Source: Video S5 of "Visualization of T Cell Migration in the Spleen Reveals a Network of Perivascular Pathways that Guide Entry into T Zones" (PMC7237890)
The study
The authors surgically expose the spleen of living, anaesthetised mice and film it by intravital two-photon microscopy, to learn how circulating T cells move through the organ's compartments: the red pulp, which is exposed to open blood flow, and the lymphoid white pulp with its T zones.

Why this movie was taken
It belongs to the part of the study that examines the structure of the places where T cells are found outside the T zones; this field is in the red pulp. The mouse is hCD2-DsRed, so its own T cells are red. Green is FITC-labelled dextran of very high molecular weight (2,000 kDa), injected intravenously a few minutes before imaging; it shows where the tracer has gone. The view is a single panel, a projection of a z stack 27 µm thick. The printed clock is min:sec and runs from 00:00 to 22:00. Scale bar 20 µm.

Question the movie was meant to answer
Where does the injected dextran appear, how are the T cells arranged and moving relative to it, and does either change over time?

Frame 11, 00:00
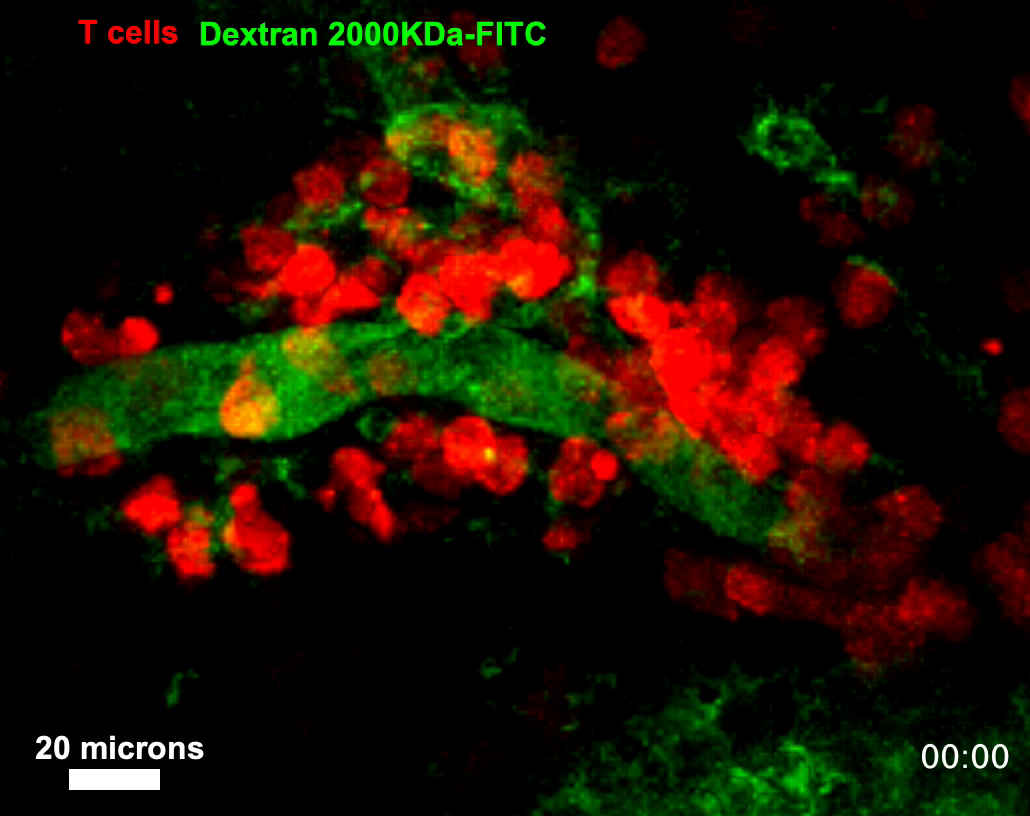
The spleen's red pulp filters blood through an open circulation: terminal arterioles empty into cords of reticular cells and macrophages, and blood then returns through venous sinuses and veins. Circulating T cells released here must somehow reach the T zones of the white pulp. A 2,000 kDa dextran should stay in plasma where vessel walls are closed and escape where circulation is open, so the tracer tests whether the places T cells occupy outside the T zones are blood-filled or sheltered from free flow.

Minutes after injection, dextran evenly fills a curved vessel about 20 µm across with smooth, sharp edges, so its wall is holding the tracer in along this stretch. Whether it is an arteriole or a venous vessel cannot be told from this frame. T cells crowd along both flanks, most densely on the convex side, while much of the surrounding tissue holds few. A dark, tracer-poor strip, probably vessel wall or perivascular tissue, separates the lumen from T cells on the concave side. T cells overlapping the lumen may lie above or below it, since this is a 27 µm projection. Elsewhere dextran is patchy and mesh-like, between some T cells and in a broader area away from the vessel, consistent with open cords or uptake by phagocytes. Several T cells are elongated, suggesting motility, but one frame cannot show movement.

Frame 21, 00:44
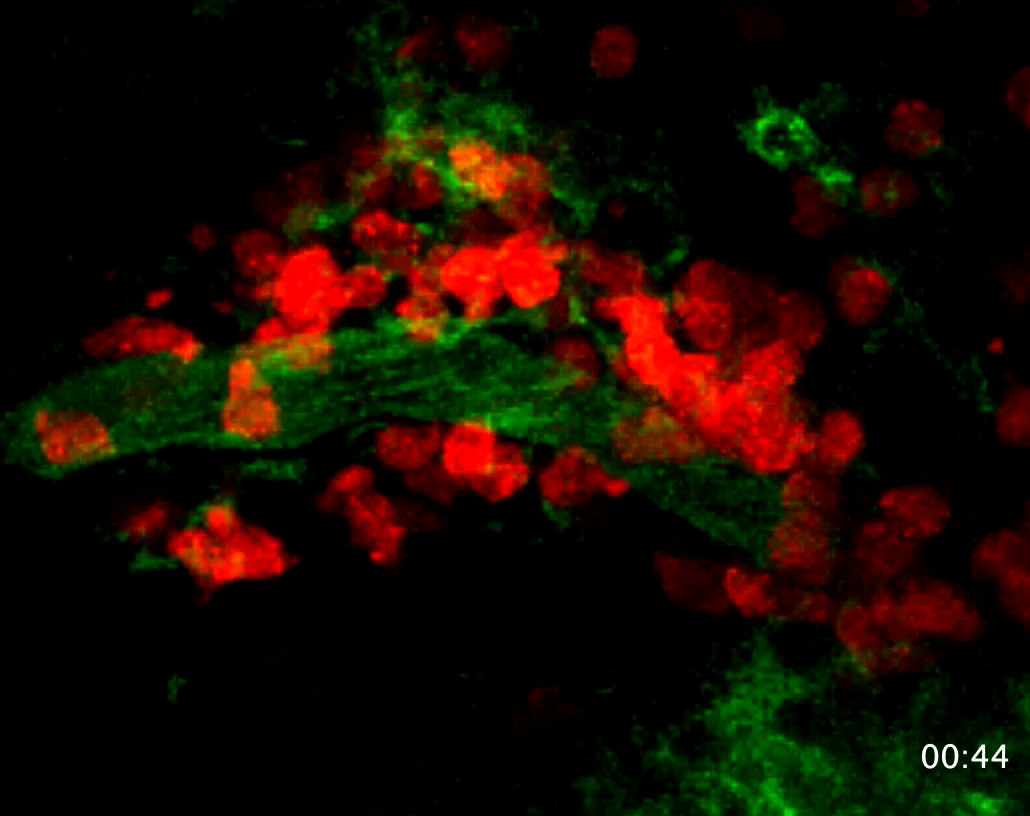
Blood is probably flowing through the vessel while the T cells around it crawl. The dextran in the lumen now breaks into fine streaks along the vessel's axis, as expected when unlabelled red cells displace tracer-filled plasma during scanning. The lumen is also dimmer, but its edges stay sharp and the dark strip on the concave side has not filled, so there is no sign of a leak.

The teardrop-shaped T cell overlapping the lumen has barely moved in 44 seconds, and neither has the one near the vessel's far end. Cells free in the stream would have been swept away, so these two lie outside the wall or are stuck to it.

Beside the vessel, T cells change shape and shift by several micrometres: separate cells on the concave side have bunched together, and one on the convex flank has stretched along the wall. This supports active motility, though no shared direction is evident yet. The ring-like dextran structure away from the vessel persists, which fits tracer held by a cell or in a small space.

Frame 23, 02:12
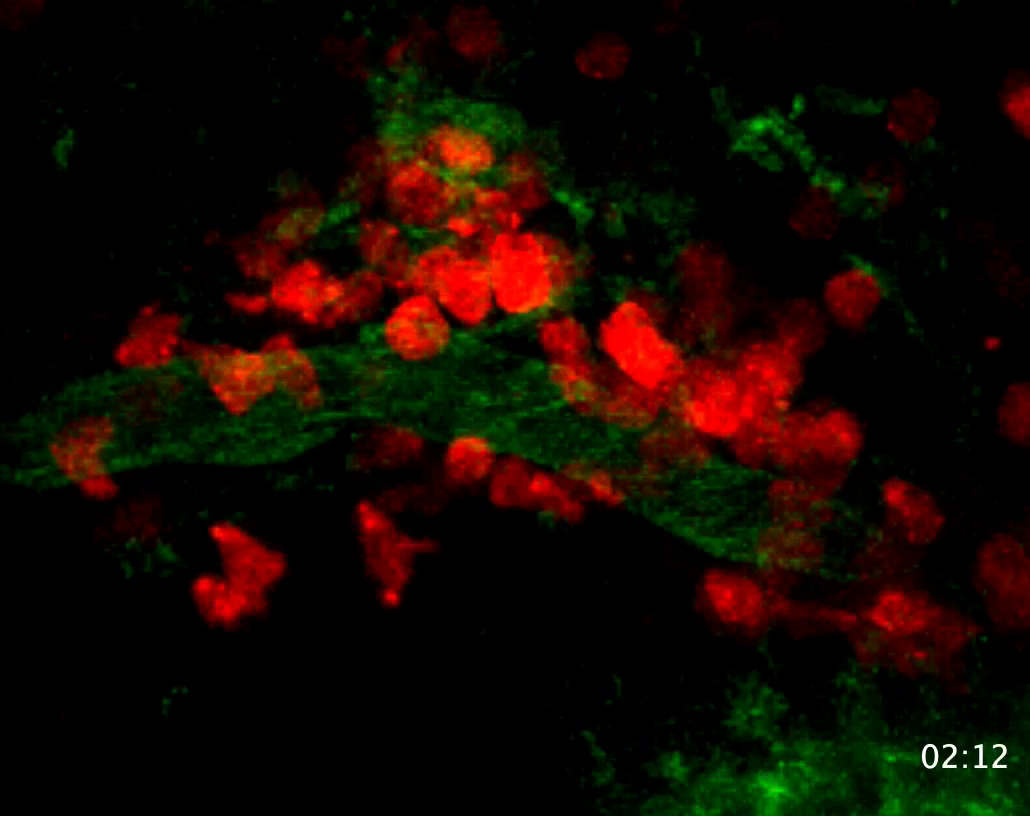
The T cells are crawling over and around the vessel, on its outer surface or close to it, rather than travelling in its blood. The teardrop-shaped cell has moved by about a cell's width or less, sideways across the lumen's axis to join others on the convex flank. The cell near the far end now extends past the concave edge. Neither path follows the flow, which favours cells outside the wall, although a projection cannot rule out adhesion inside or a crossing.

Just beyond the concave side, one T cell stretched into a thin rod, then shortened and put out a side protrusion with little net travel, as a cell probing tissue would. On the convex side, a chain of T cells has separated into more compact bodies, so contacts are short-lived within a lasting crowd.

Dextran stays streaked within sharp lumen edges and the concave tissue remains almost tracer-free. The dextran ring has become an irregular branched shape, which weakens the case for a fixed space and suits a shape-changing phagocyte, or a small shift in focus.

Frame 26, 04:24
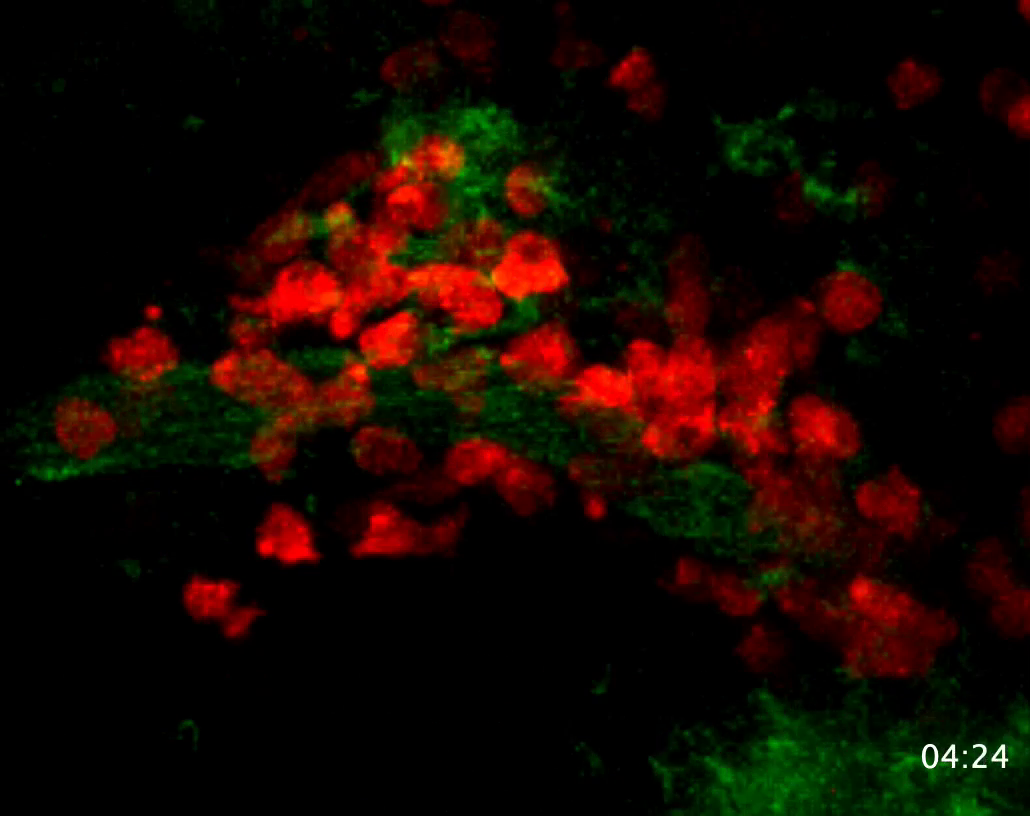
T cells continue to crawl over the vessel, and more of them now span it. A mid-stretch of lumen that was nearly bare early in this interval is partly covered: one T cell stretched across it from the convex crowd, and others near the former teardrop cell spread over it, with a cell body now at the concave edge. Tight crowding prevents a firm claim that one cell made the full crossing. Their slow movement across the flow axis again suggests the outer surface, probably guided by perivascular stroma, though this movie does not label it.

Beyond the concave wall, the rod-shaped T cell extended side arms and swung from perpendicular to parallel with the vessel, a change of polarity with little net travel. Of the bunched pair, one crept toward the vessel while its partner stayed behind. The cell near the far end merely rounded up, so motility varies between cells.

Lumen dextran has fallen to about a third of its starting signal while the broad outer area is as bright as at 00:00, so this is not a general loss of signal. More red cells in the lumen, clearance from plasma or depth could each contribute. The concave tissue remains almost tracer-free, so the missing tracer is not visibly spreading into it. Dextran persists among the convex T cells, but a projection cannot show whether they share its space.

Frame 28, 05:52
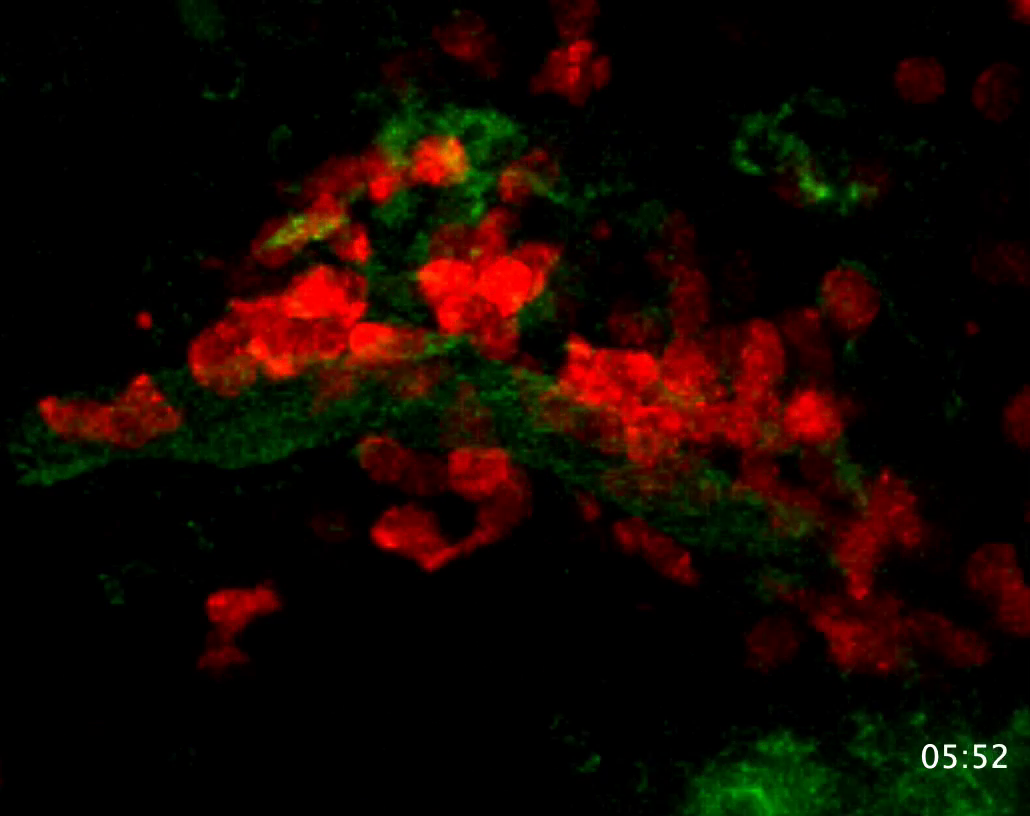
The T cells' spread over the vessel proves short-lived. Those that had covered the lumen near the former teardrop cell have largely cleared it, and a compact group now lines the convex flank there. The cell body at the concave edge was already gone midway, by retreat or a change of depth. The T cells are therefore patrolling back and forth around the wall, with no sustained crossing in one direction.

At the vessel's far end, a T cell from just outside the convex edge crept onto the vessel and met the rounded cell, and the two now lie end to end. Beyond the concave wall, the former rod lengthened parallel to the vessel, then ended joined by a thin process to a cell group at the wall. The bunched-pair cell that had moved ahead shrank and vanished, probably leaving the imaged depth.

As the convex crowd split into clumps, dextran showed in the gap, so some tracer lies near these cells in projection. The lumen edge stays sharp and the concave tissue almost tracer-free.

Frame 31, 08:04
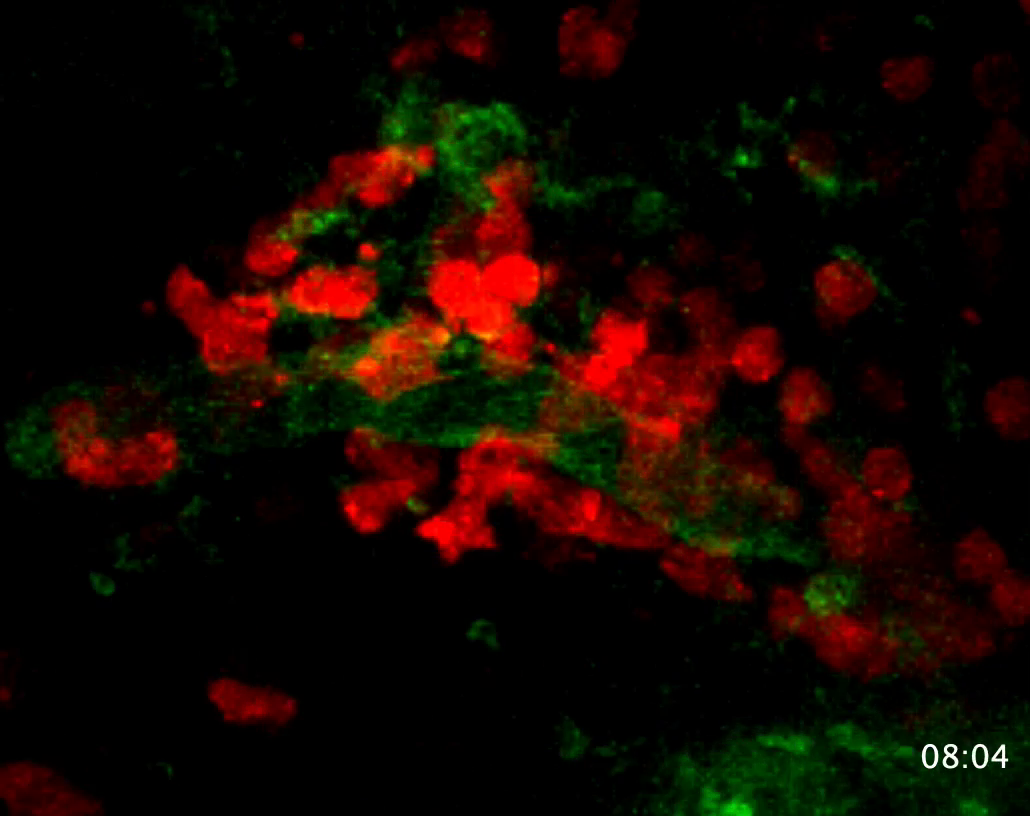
T cells are now gathering along the concave side of the vessel too, forming a nearly continuous file against the lumen edge where separate cells lay before. The thin process that joined the former rod to the wall group is lost first; then cell bodies close up along the wall, some lengthening parallel to it. The tracer-poor strip here is therefore at least partly tissue that T cells can enter, probably a perivascular sheath, rather than vessel wall alone.

Attraction to the wall is not universal. The remaining bunched-pair cell crawled more than a cell length away into tracer-free tissue, mostly between 06:36 and 07:20, then turned parallel to the vessel. The two far-end cells parted and touched again, while a bright rounded pair in the convex crowd stayed put.

The convex clumps loosened further, exposing dextran between them. Lumen brightness fluctuates, yet no haze spreads into the concave tissue. A cell-sized dextran ring newly visible beside the vessel is perhaps a loaded phagocyte, or a shift in depth.

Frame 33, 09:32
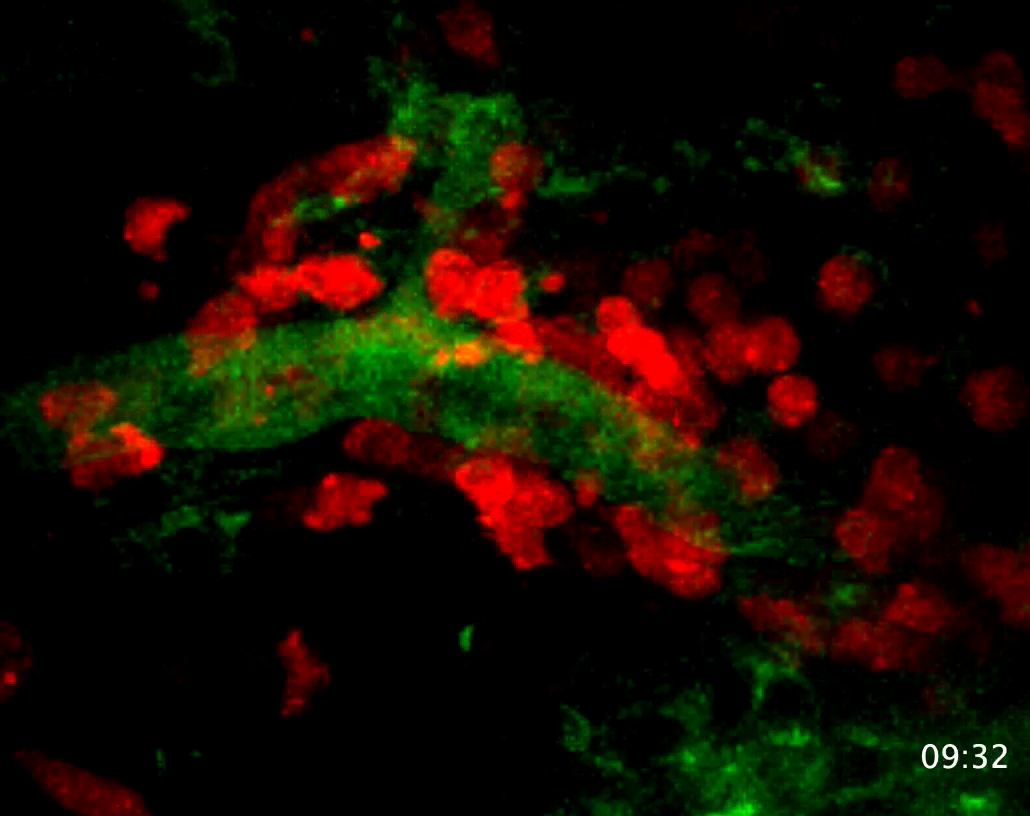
The vessel has a side branch. As dextran fills the lumen brightly and evenly, a channel roughly 10 µm wide or less stands out, running from the convex wall between T cells to the irregular tracer area beyond. Traces of it were already visible among the convex T cells before this fill. Some of the "patchy" dextran there is therefore probably blood space, not only cord or phagocyte uptake as I suggested. The fill came in steps: the tapering half brightened first, by 08:48, and the far half mostly in the last 44 s. The lumen is now almost as bright as at 00:00, so plasma still carries much of its tracer. T-cell signal and the outer tracer area barely changed, so more plasma and fewer red cells, or slower flow, explain the fill better than a depth shift. The lumen edge stays sharp.

T cells still sit around these channels while changing places. One left the convex cluster by 08:48 and moved into nearly tracer-free tissue, while its neighbours lie at the lumen edge. Others form a long arc beside a dextran strand. The concave file has broken into clumps that still line the wall, and the remaining bunched-pair cell turned to point toward the vessel.

A faint dextran mesh appears beyond the concave wall, without a gradient from it, so local uptake or a depth change is likelier than leakage.

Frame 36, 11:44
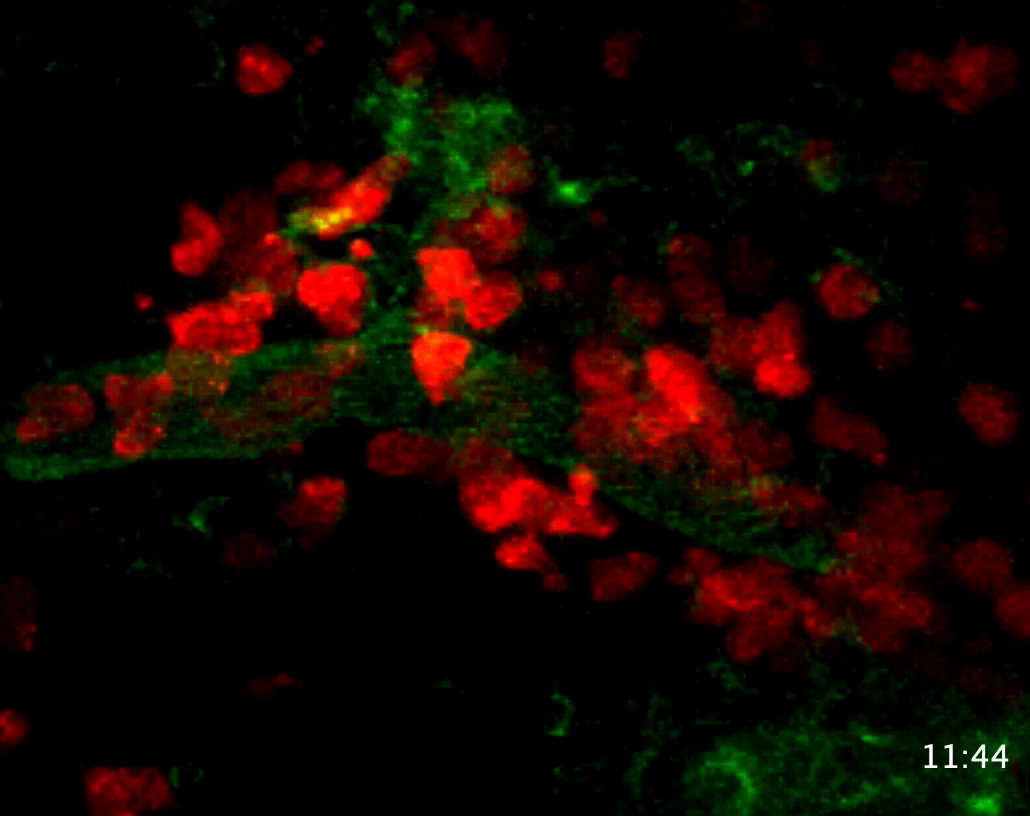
T cells are crawling over the vessel again, mainly from the convex flank. At the branch, one or more cells at the lumen edge drew together by 11:00, and a wedge-shaped cell now tapers across the flow axis, its tip probably leading. Further along, the convex crowd spread over the lumen and stayed there. This slow sideways advance again favours the outer surface.

On the concave side, the main clump stretched away from the vessel by 11:00, then lay along it as a gap opened between it and cells toward the tapering end. The last bunched-pair cell grew a side arm and nearly faded, probably leaving the imaged depth. A T cell that came into view beyond the convex crowd at 11:00 moved about 15 µm in the next 44 s, farther from the vessel, so T cells outside the crowd can be motile too.

The bright fill had already given way to streaks by 10:16. Where the vessel bends, these streaks lie nearly along the scan lines rather than the axis, so they suggest blood moving too fast for the scan but do not give its direction. Most of the concave mesh faded with the fill, so it was no lasting uptake. The side branch is dimmer but still traceable, and no leak develops.

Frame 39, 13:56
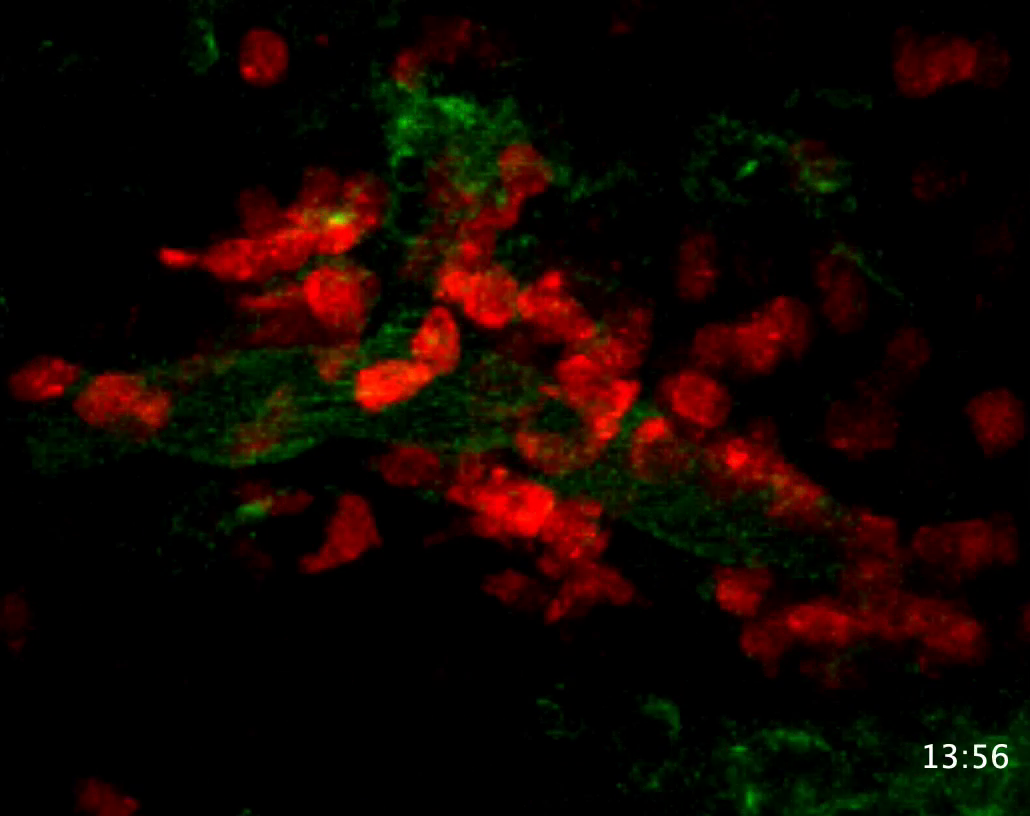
T cells are following one another along the side branch and onto the main vessel. The wedge-shaped cell turned rather than crossing: by 12:28 its tip had swung obliquely along the vessel, toward the far end, and then it almost stopped. More cells closed up behind it by 13:12, forming a file beside the dextran-filled branch. By 13:56 the front two stayed together while a gap opened behind them. This suggests a shared track, probably stroma around the vessel, though cells following one another by contact could look similar.

The convex crowd that had spread over the lumen thinned into a chain, leaving a few cells over the vessel; that cover was transient too. On the concave side, part of the wall clump extended away from the vessel, while a separate cell stretched and then developed a tapered end.

The far end of the lumen nearly lost its tracer signal at 12:28 and regained it by 13:12, probably through a depth shift or altered filling; the tapering end barely changed. Dextran still shows no spread into the concave tissue.

